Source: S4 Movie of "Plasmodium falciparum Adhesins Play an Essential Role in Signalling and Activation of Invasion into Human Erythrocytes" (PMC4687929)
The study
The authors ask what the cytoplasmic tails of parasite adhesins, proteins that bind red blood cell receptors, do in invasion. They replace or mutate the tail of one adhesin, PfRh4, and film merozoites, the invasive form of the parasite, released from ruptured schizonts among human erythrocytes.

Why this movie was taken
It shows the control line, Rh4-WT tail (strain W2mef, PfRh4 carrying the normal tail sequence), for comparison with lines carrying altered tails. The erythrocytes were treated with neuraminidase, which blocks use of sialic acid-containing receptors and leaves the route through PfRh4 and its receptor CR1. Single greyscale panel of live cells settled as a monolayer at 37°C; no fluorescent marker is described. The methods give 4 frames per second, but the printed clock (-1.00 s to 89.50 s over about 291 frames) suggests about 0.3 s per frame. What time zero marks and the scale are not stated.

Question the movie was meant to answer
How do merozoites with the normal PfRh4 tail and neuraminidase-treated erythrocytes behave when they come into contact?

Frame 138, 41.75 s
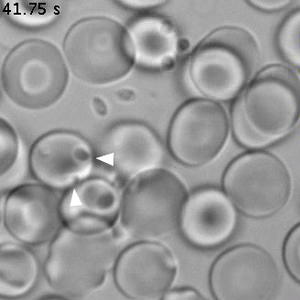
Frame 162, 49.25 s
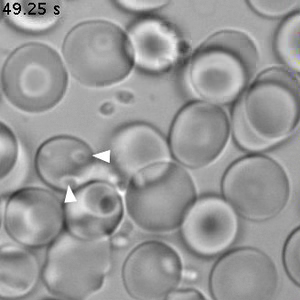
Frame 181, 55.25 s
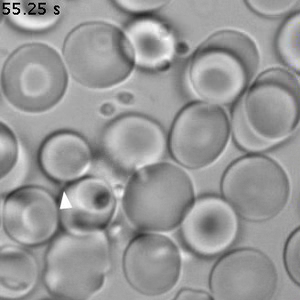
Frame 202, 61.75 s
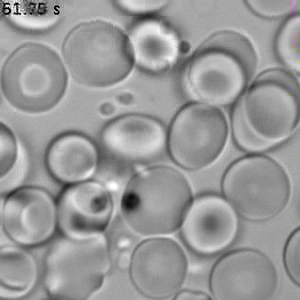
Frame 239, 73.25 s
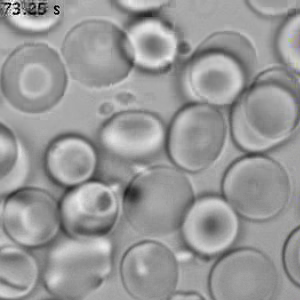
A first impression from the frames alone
The host contracts to a small smooth sphere-like cell while parasites are still settling, and never spikes. Seen: from about 42 s to 54 s the arrowed cell shortens in both axes, its edge becomes thick and dark, and it then keeps a nearly constant size to 89.5 s, while distant red cells keep theirs. Contraction starts about 2 s after the first body closes to a dot (about 40 s) and before the second and third are lost. Known (quoted in the notes): echinocytosis in this strain starts 31-38 s after entry ends. Inference: this may be a separate, earlier response, such as ion and water loss, surface membrane taken into up to three vacuoles, or a direct route to a spherocyte that bypasses crenation. Multiple entry could use up the spare membrane that spikes need. A change in thickness or tilt cannot be fully excluded in one focal plane.

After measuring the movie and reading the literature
One multiply invaded red cell rounds up smoothly
One red blood cell that appeared to be entered by up to three malaria parasites shrank in outline by about 30% over about 13 seconds into a smooth round shape, without clear spikes before the film ended; earlier 3D imaging by others already describes such early rounding, and its cause was not tested here.

What could not be tested comes first. A single focal plane gives no volume and no surface area, the later parasites fade from focus before entry is seen to finish, and only one multiply entered cell was filmed. Cause is therefore inferred.

When a merozoite enters a red cell, the host usually turns spiky about half a minute later and then recovers. Here 1 of 1 arrowed host instead became small, round and smooth while later parasites were still visible. Its outline enclosed 3022 px before entry, 2984 px at frames 126-138 and 2102 px from frame 200, a fall of 30%. The fall ran from about 42.7 to 55.3 s in two phases, fastest near 45 s and 51 s. Both axes shortened to a near-circle, and 7 of 7 usable control cells stayed within about 6%. Plain tilt or focus does not explain this. No clear spikes appear, although a small mark grows at the edge after frame 206.

Several measurements weaken a simple reading. The same cell had earlier dipped 16% and recovered fully. A neighbour visibly turned over. In S3 a contacted cell with no visible entry lost 10-17% and partly recovered. Cupping or lifting from the glass may therefore contribute.

The favoured explanation is that entry moves host membrane into the parasite vacuoles. Light-sheet imaging by others showed hosts losing surface stepwise as one or two parasites entered and becoming more spherical at once, before spikes (PMC8206130). Water loss is not needed: with an assumed pixel size, the final outline could still hold a normal volume. Against it, the outline was back at its pre-entry size after the first body seemed closed, and neither phase of the fall could be tied to a particular entry.

The claim that multiple entry abolishes spikes is untested. Spikes begin on average 31-38 s after entry and are absent in about 8% of W2mef invasions (PMC4344246). The later bodies vanish at about 50-54 s and the film stops at 89.5 s. The other three movies show no clear completed entry and cannot decide it.

The source paper does not report the rounding. Fig 6A draws normal echinocytosis for this condition, which this movie does not show; Figs 4 and 5 contain no live host shape. What is left as new is one example, apparently with up to three entries into a neuraminidase-treated cell, of a known early shape change.

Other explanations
1. Cupping or lifting off the glass, membrane hidden in a fold: about 25%. For: reversible 16% dip in the same cell, 10-17% in an S3 contacted cell, a reorienting neighbour. Against: 30%, both axes, stable for about 34 s. Not excluded in one plane.
2. Ion and water loss: about 7%. Against: outline still fits a normal volume; PMC8206130 found no link between Gardos-channel inhibition and echinocytosis. Volume not measured.
3. Plain tilt: about 3%; tilt shortens one axis, both shortened.
4. Focus or compression artefact: about 2%; 7 of 7 controls held, while the target rim moved about 4-6 px.
5. Other, such as active pre-spike sphering by parasite lipids or calcium: about 3% alone, more as a contributor.
Separate add-on claim, a direct route that skips spikes: about 6%. Film ends about 57 s after the first apparent closure, past the average 31-38 s delay, but only about 35-40 s after the later bodies vanish; about 8% of W2mef invasions do not crenate anyway (PMC4344246).

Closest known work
Nearest: PMC8206130 (Geoghegan 2021, opened). Same: host loses surface and becomes more spherical immediately after entry, before echinocytosis, with one or two parasites, measured in 3D on 16 cells. Left as new here: only one cell with up to three apparent entries, neuraminidase-treated, without clear spikes by 89.5 s.

PMC4344246 (Weiss 2015, opened in passages): echinocytosis starts on average 31-38 s after entry and follows 91.9% of W2mef invasions, so hosts that do not crenate are known.

PMC3610737 (Safeukui 2013, opened in passages): ring-infected cells show 9.6% mean surface loss, estimated from projected area, hours later.

PMC13090196 and PMC12116788: seen in search results only, not opened.

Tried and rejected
My first wording 'one smooth step' is withdrawn: the fall has two rate peaks. First control seeds were misplaced and re-seeded. S1-S3 tracks mostly drifted; one S3 cell was redone, still with a rough contour. Plain tilt and focus rejected by two-axis shortening and 7 of 7 steady controls. Dehydration not required by the geometry. Searches on multiple entry and rounding gave nothing closer than PMC8206130. Tests that could not be run: volume, 3D shape, one versus two versus three entries, longer follow-up.

